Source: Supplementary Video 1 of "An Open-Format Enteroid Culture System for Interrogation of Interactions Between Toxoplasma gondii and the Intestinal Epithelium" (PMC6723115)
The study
The authors develop ways to expose mouse small-intestinal enteroids (3D cultures of epithelium around a central lumen) to T. gondii, and study how parasite and epithelium interact.

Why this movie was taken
It belongs to the fragmentation method, in which enteroids are broken up by pipetting, mixed with tachyzoites and re-plated in Matrigel. The enteroid is from ROSA mT/mG mice, whose cells carry membrane tdTomato (red); Cre would switch a cell to membrane GFP. The parasites (Pru-tdTom-Cre) also express tdTomato; objects judged to be parasites by shape and brightness were pseudocoloured white in Imaris. Live two-photon imaging, 24 h of infection according to the caption. Single view, with a small overview inset at top right. The methods give z-stacks every 2 min for 50 min; the printed clock runs 0 to 23 s over about 24 distinct frames, so it probably counts frames, and real timing is unsure. Scale bar 10 µm.

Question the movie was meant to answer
Where are the parasites relative to the epithelium and lumen, and do they change position or shape over time?

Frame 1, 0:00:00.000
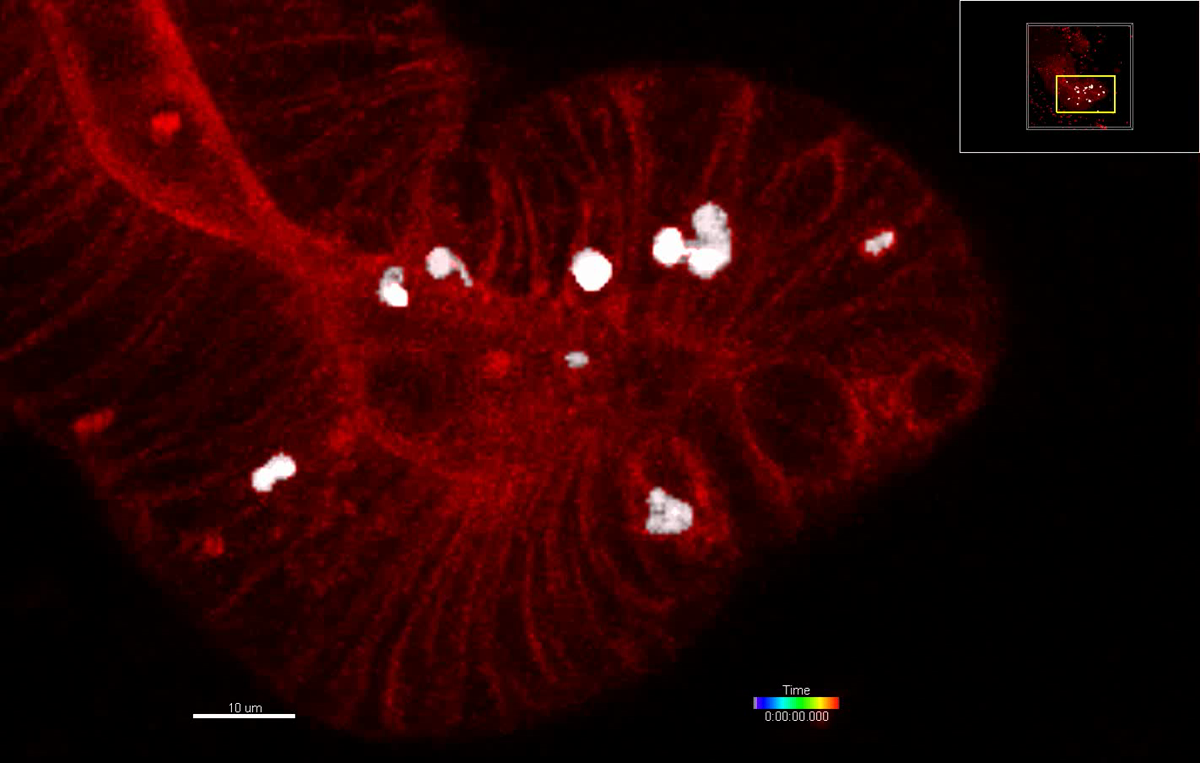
This enteroid is a closed sheet of columnar intestinal epithelium, with apical surfaces facing the lumen and basal surfaces facing the Matrigel. Membrane tdTomato outlines the tall cells, whose lateral membranes fan out from the bud's central axis. A brighter apical border, probably membrane-rich microvilli, lines the open lumen that narrows toward this crypt-like bud. The rounded profiles near the bud tip could be dividing or secretory cells.

Toxoplasma tachyzoites normally glide, actively invade host cells and divide in pairs inside a parasitophorous vacuole. Pipetting broke the epithelium open, giving parasites access to the apical side before it resealed. The movie asks where they ended up and whether they still move or change shape.

At about 24 h the epithelium looks intact and polarised. Several putative parasites lie along the bud's axis, near the apical ends of the cells, while others sit deeper, between apical and basal surfaces. One irregular cluster lies within a membrane outline, suggesting an intracellular group, perhaps replicated in a vacuole. The elongated bodies fit single tachyzoites or pairs; the round ones, about 4 µm across, could be parasites seen end-on, rounded parasites or small vacuoles. Because host and parasite share tdTomato, bright host debris remains possible, and one plane cannot prove a parasite is inside a cell.

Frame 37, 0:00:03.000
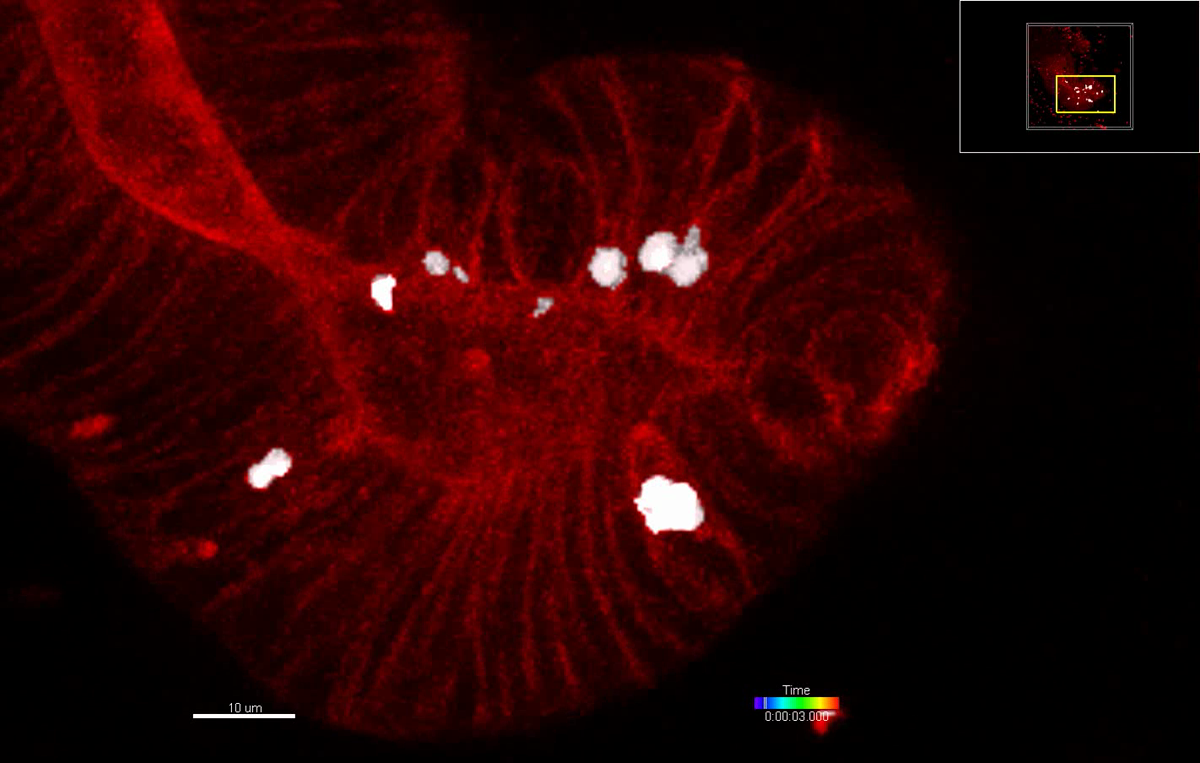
The epithelium stays closed and polarised, and several parasites hold their places, as expected if they are lodged in cells or against the apical border rather than gliding. The elongated pair in the lateral epithelium barely shifts. The apical bodies keep their order but draw together: the single rounded body and the nearest of its neighbours go from about 8 to 5 µm apart, centre to centre, and the neighbouring group's third lobe shrinks to a thin projection.

The tissue changes around them. The bud tip draws in by about 5 µm, the large rounded cell shows a smaller profile, and the lumen fills with apical membrane signal. Tissue shortening along the bud could push parasites together without any motility of their own, but so many changes at once suggest that the optical section is also passing to another level.

That affects how the parasites read. The cluster inside the membrane outline looks larger and brighter, its profile nearly doubling, but even at 2 min per frame this is far too fast for replication, since tachyzoites typically need several hours per division. More of one group has probably entered the section. The small body near the tip disappears, and another appears at the apical border; either could have moved, but a change of plane explains both.

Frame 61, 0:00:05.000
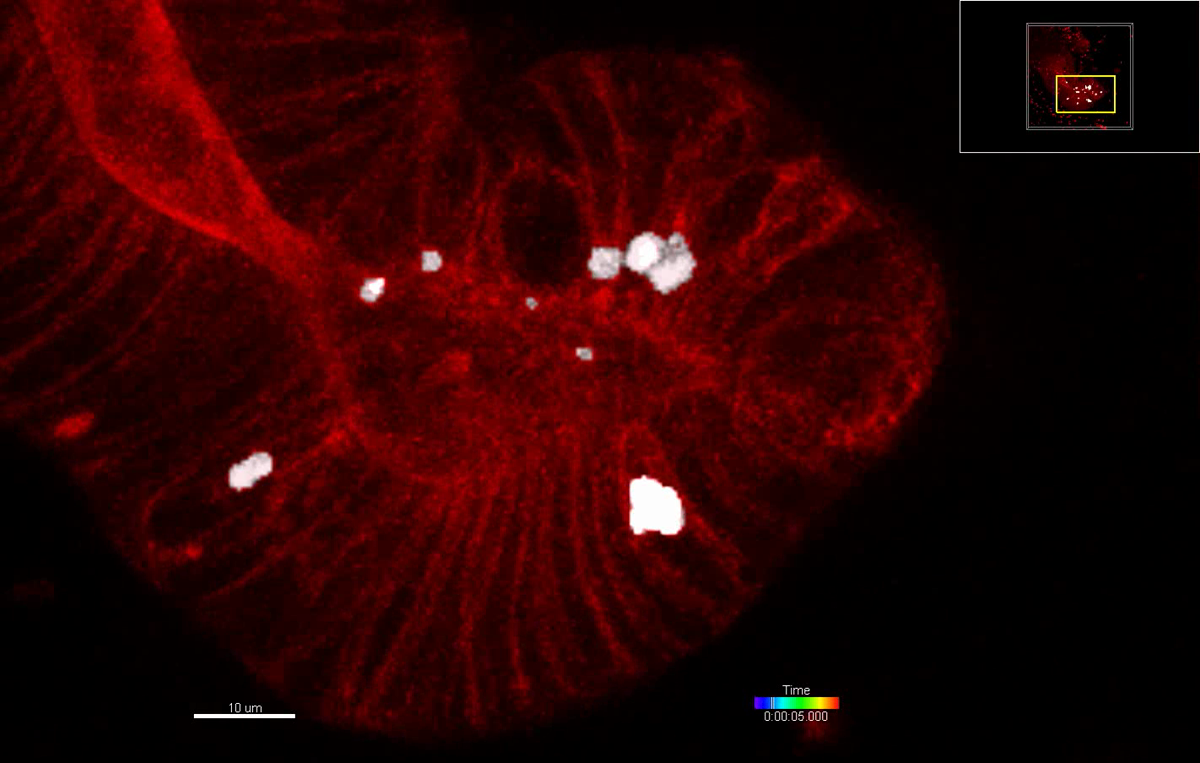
The parasites are mostly carried along with the epithelium rather than travelling through it. The elongated pair shifts about 2 µm, and nearby host-membrane bodies move with it by almost the same amount, as expected for parasites held in or against cells. The intracellular-looking cluster also moves with its surrounding membrane, and its slightly smaller profile is no evidence of parasite loss.

The apical bodies keep drawing together: the single rounded body and the apical pair close a further 1.5 µm or so until they touch. Squeezing between host cells, slight parasite movement or a tilted section could all do this. The pair's thin projection lengthens, then shortens, but a tachyzoite tilting through the section or the pseudocolour threshold explains that as well as active shape change.

Beside them, a host cell's membrane outline widens steadily against the apical border. It may be a mucus-filled goblet cell or a cell rounding for mitosis, but the bud-tip profiles are also being replaced, so continued change of section remains likely.

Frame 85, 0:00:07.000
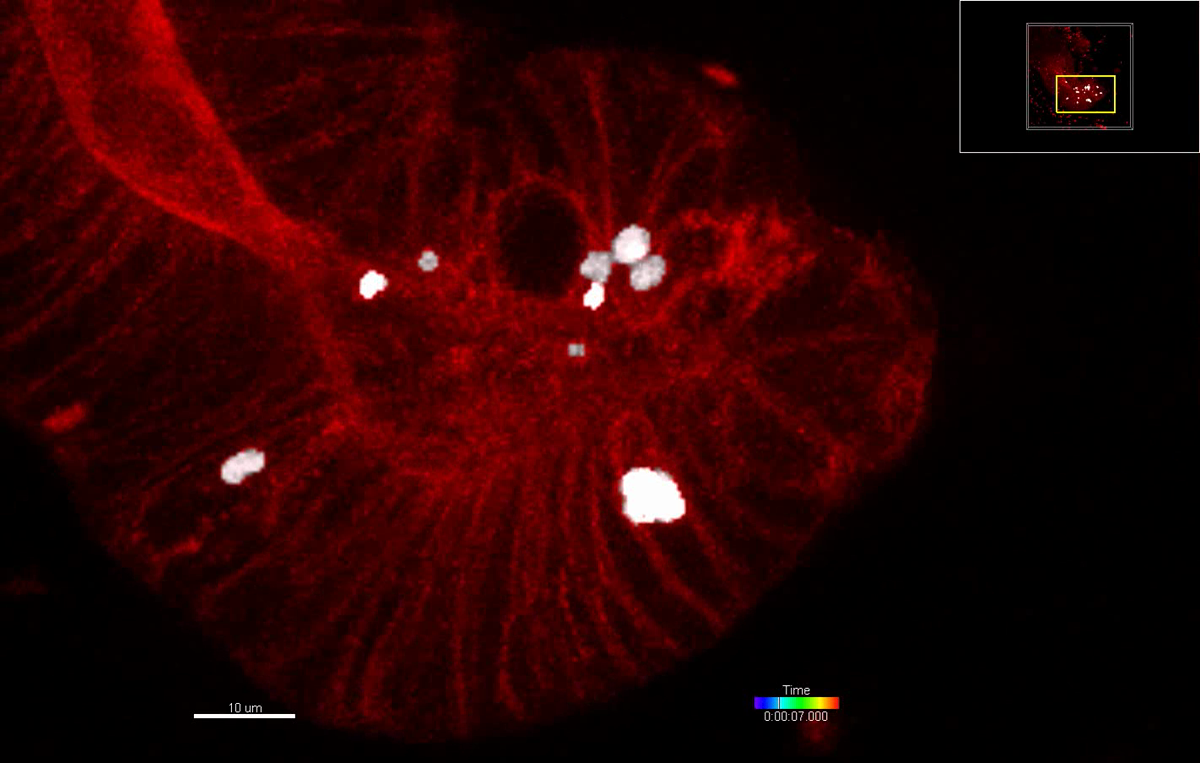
The apical parasite group rearranges while most other putative parasites still ride with the tissue. Its three rounded bodies turn from a near-line into an arch: the one nearest the bud tip swings inward, shortening the distance between the outer two by about 1.5 µm without clear separation. They could be loosely held in the lumen or between cells, pushed by the epithelium, or slightly motile. A tilting section could also do this, so it does not establish gliding.

The epithelium is deforming or being cut differently nearby. Membranes bunch at the shoulder beside the tip, the outer contour notches there, and narrow radiating cells replace the large rounded profile. The bulging cell beside the parasites keeps roughly its size, so its earlier widening has slowed.

A small bright body appears beneath the arch and enlarges over successive frames, probably a parasite entering the section. The intracellular-looking cluster becomes rounder but stays within the same cells; these changes are too quick for division.

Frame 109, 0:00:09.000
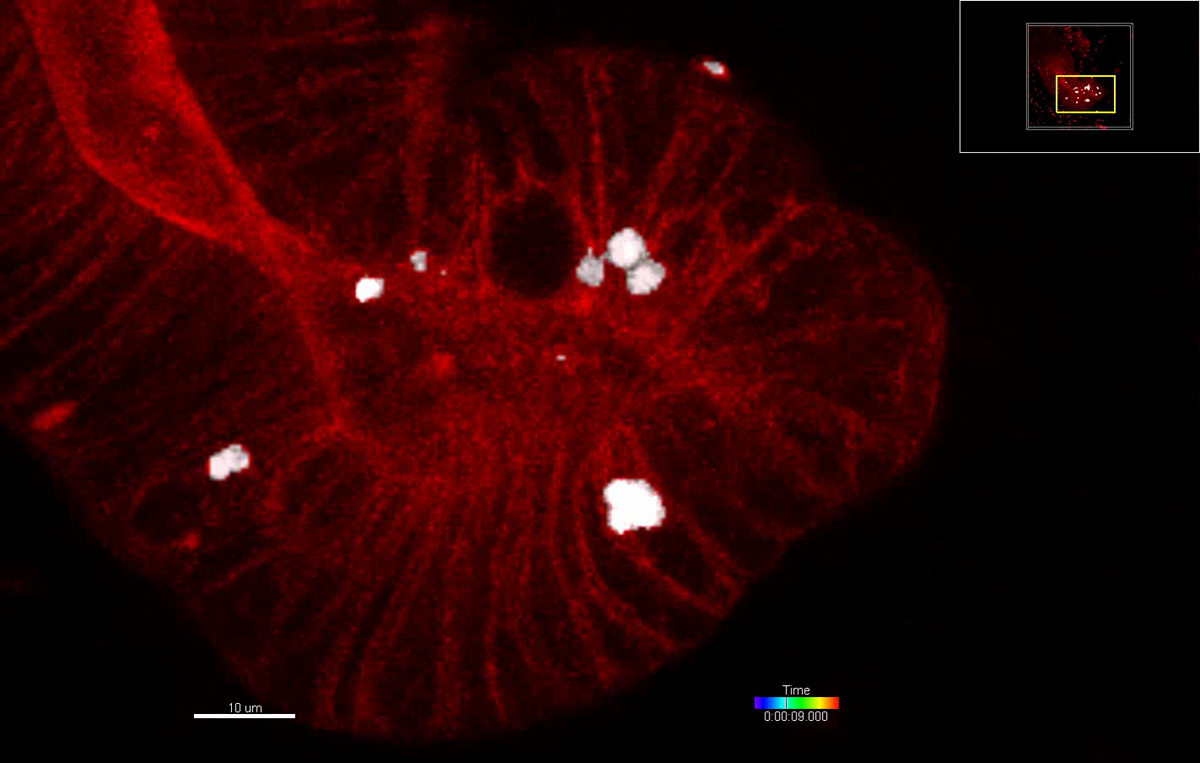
The apical parasites now hold their arrangement: the three rounded bodies keep nearly the same spacing while the arch shifts about 0.5 µm, so its earlier rearrangement has paused. This fits parasites lodged among host membranes better than sustained gliding. The larger cluster moves about 2 µm with the surrounding lateral membranes. It becomes notched, and the elongated pair looks more two-lobed; separate tachyzoites within each are possible, but division is not shown.

I called the small body beneath the arch a parasite entering the section. That is now less secure: its pseudocolour disappears while a tdTomato-bright spot remains there. Conversely, a tdTomato body at the basal surface gains parasite pseudocolour without appearing anew. Both could be parasites or host debris near the classification threshold, so neither switch shows invasion or exit.

At the bud tip, bunched membranes give way to long radiating cell borders and the shoulder notch smooths out. The epithelium may be relaxing, but a shifting section remains likely.

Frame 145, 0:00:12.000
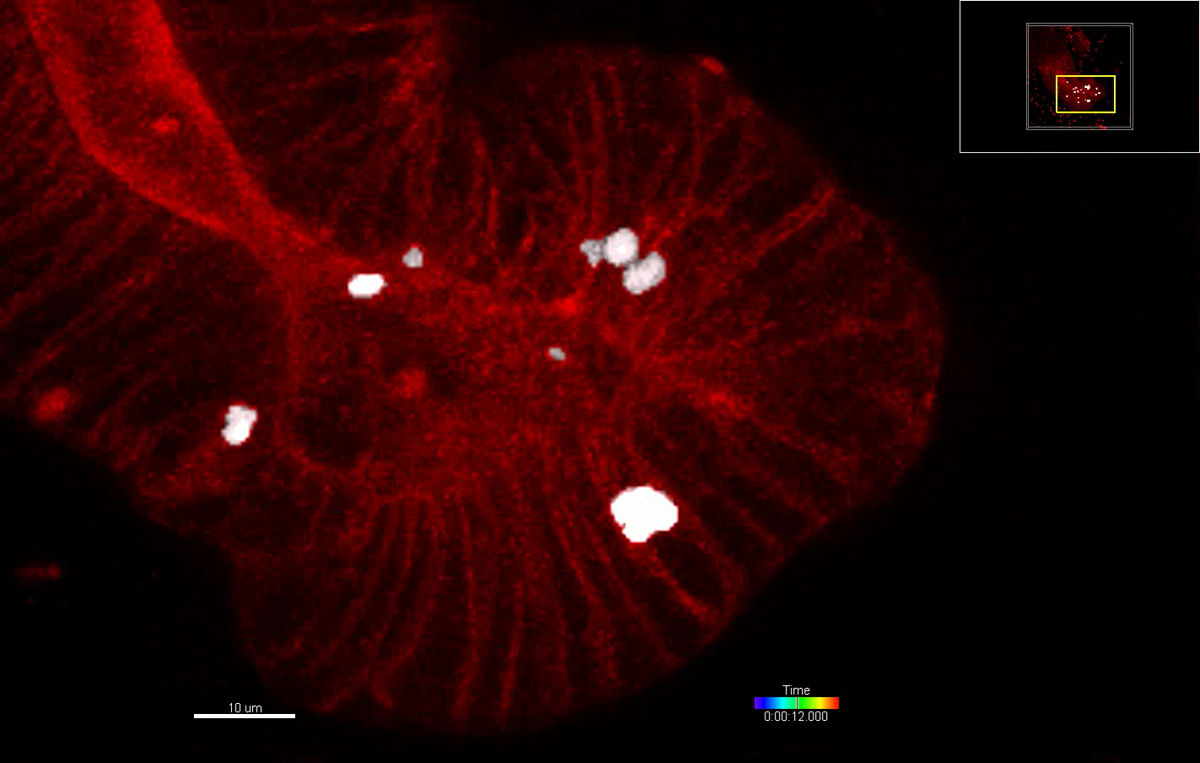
The large bulging cell beside the apical parasites shrinks to small rings and then gives way to narrow lateral membranes. Emptying of a goblet cell's mucus could collapse a profile this way, and no two daughter cells appear as a completed mitosis should leave. A dark space also enlarges on the lumenal side of the opposite flank's apical border. It is probably open lumen, though a rounded shed cell could look alike, and its opening at the same time makes a shifting section more likely.

The basal contour on that flank draws inward by 5 to 7 µm into a notch. The elongated pair moves about 4 µm inward with it, farther than the nearby basal tdTomato body, and turns on end, but it is still in the epithelium, outside the apical border. Local tissue deformation could carry and rotate lodged parasites; independent movement is not excluded.

The smallest apical body shifts about 2 µm basally, flattening the arch, so this group is still not rigidly fixed. A parasite at the lumen's narrowing end lengthens from roughly round to oval, probably a tachyzoite tilting into the section. The basal body has lost its parasite label while its tdTomato persists, supporting threshold flicker.

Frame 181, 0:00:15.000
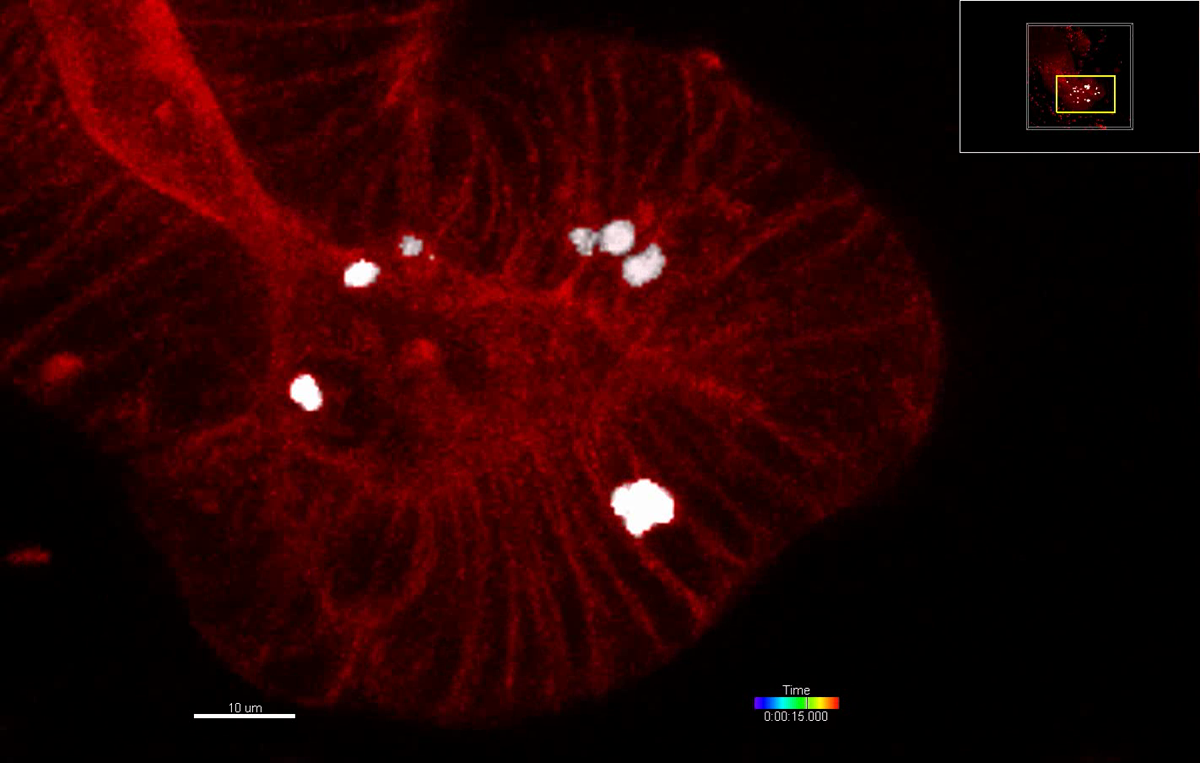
One putative parasite, the elongated body in the flank epithelium, now moves largely independently of its surroundings and crosses the line of the apical border. It hardly travels at first and lies just outside the border, where the membrane signal is thin. In the last step it lies about 7 µm closer to the lumen, on the border's lumenal side beside the dark space, while the basal tdTomato body stays almost still and the intracellular-looking cluster shifts less than 1 µm. Tissue deformation alone would not carry it that far.

A tachyzoite could easily cover this distance in 2 min, since moving tachyzoites in Matrigel average about 0.6 µm/s and reach about 2 µm/s (PMC3906025). Egress from a host cell or passive displacement is also possible; extrusion of an infected cell is less supported, because no rounded host cell is seen leaving with it. The body dims slightly, then returns brighter and more compact, so a different parasite may have entered the section; neither gliding nor egress is established.

Meanwhile the flank's basal notch fills outward and a curved membrane outline about 10 µm wide opens inside it, as if the tissue relaxes or the section shifts. The apical trio stays close together; its smallest member nearly loses its label, then regains it, supporting threshold flicker.

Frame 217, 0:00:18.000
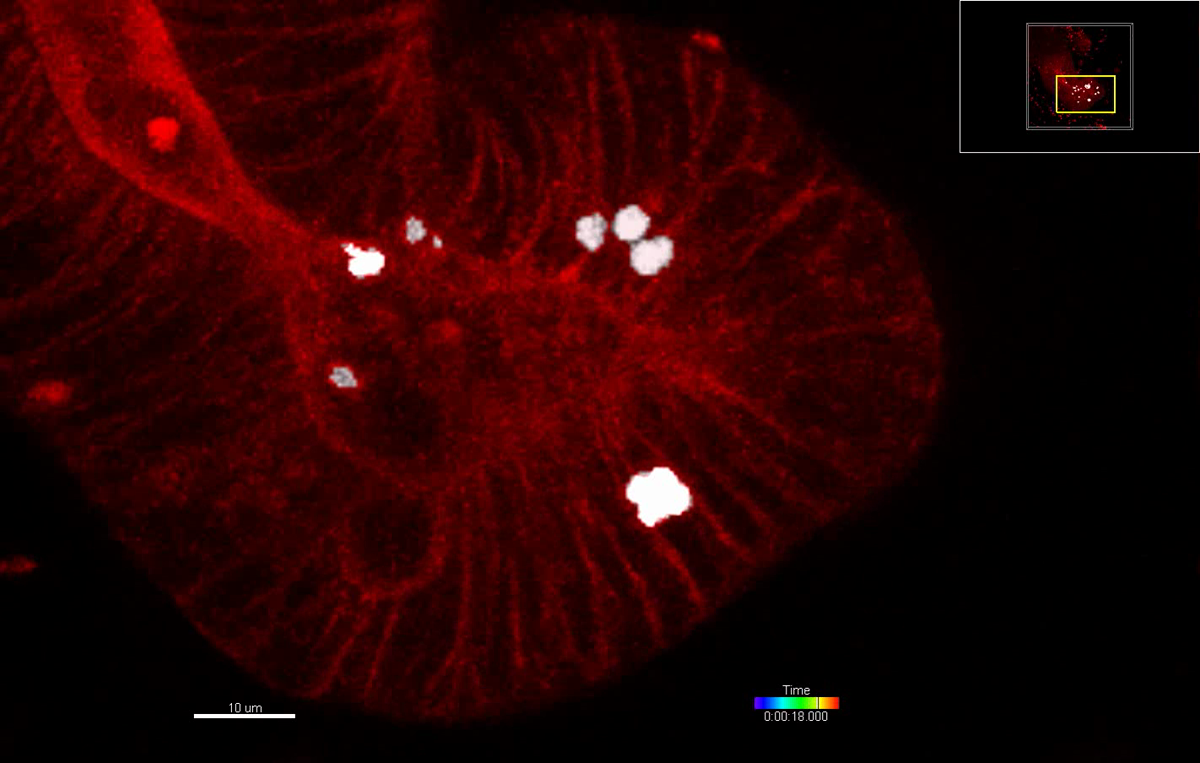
The flank parasite, now on the lumenal side of the apical border, slows and is mostly carried with the tissue. It advances about 2 µm in the first step and about 1 µm in each of the next two; after the first step, the apical membrane beside it moves about as much, so little of the later movement need be its own. It then shrinks and dims sharply, probably leaving the section; loss of tdTomato through parasite death would be hard to explain in one step.

A curved membrane band, continuous with the apical border, separates it and a dark space from the surrounding cells. This supports a position in a lumenal pocket, where it could be unattached or held at an apical surface just above or below the section.

Nearby, the membrane outline about 10 µm wide keeps its size while its border becomes more complete, as a goblet cell or rounded cell would look, though the section may simply have reached its middle. In the open lumen, a compact tdTomato body brightens and persists without parasite label; it could be shed host debris or an unclassified parasite. The apical trio and multilobed cluster keep their arrangement, consistent with lodged parasites.

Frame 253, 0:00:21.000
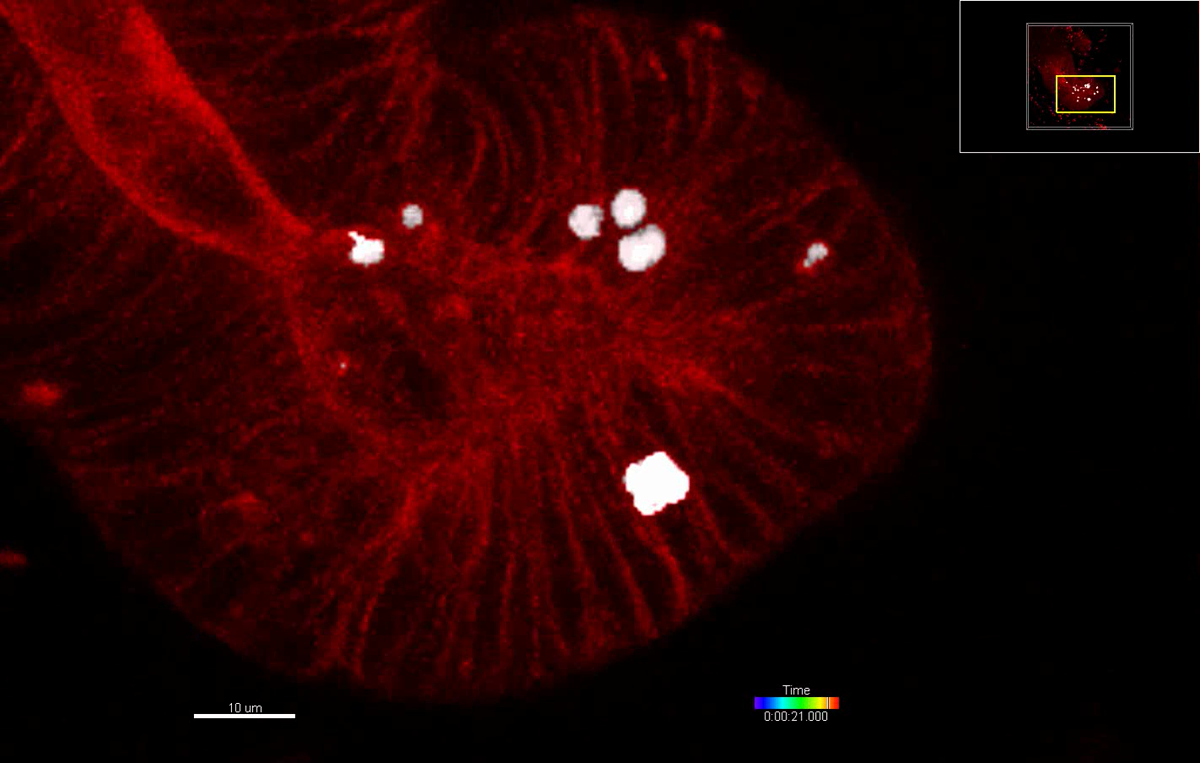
The section now seems to pass into a different level of the epithelium while most parasites keep their places. The 10 µm ring breaks up over successive steps and is replaced by lateral membranes converging toward the lumen. A goblet cell emptying could do this, but the basal contour also draws inward and the compact lumenal body vanishes in one step, so a change of level explains more.

The flank parasite loses its label first, leaving a dim tdTomato patch that fades before a tiny spot returns at almost the same place. That fits a parasite slipping out of the section rather than gliding far or dying.

Conversely, a diffuse tdTomato patch appears within the bud-tip epithelium, then sharpens into a small labelled body that stays put. It is probably a lodged parasite entering the section; invasion is not shown.

The apical trio and multilobed cluster shift about 1 µm with the tissue and keep their arrangement, still consistent with lodged parasites.

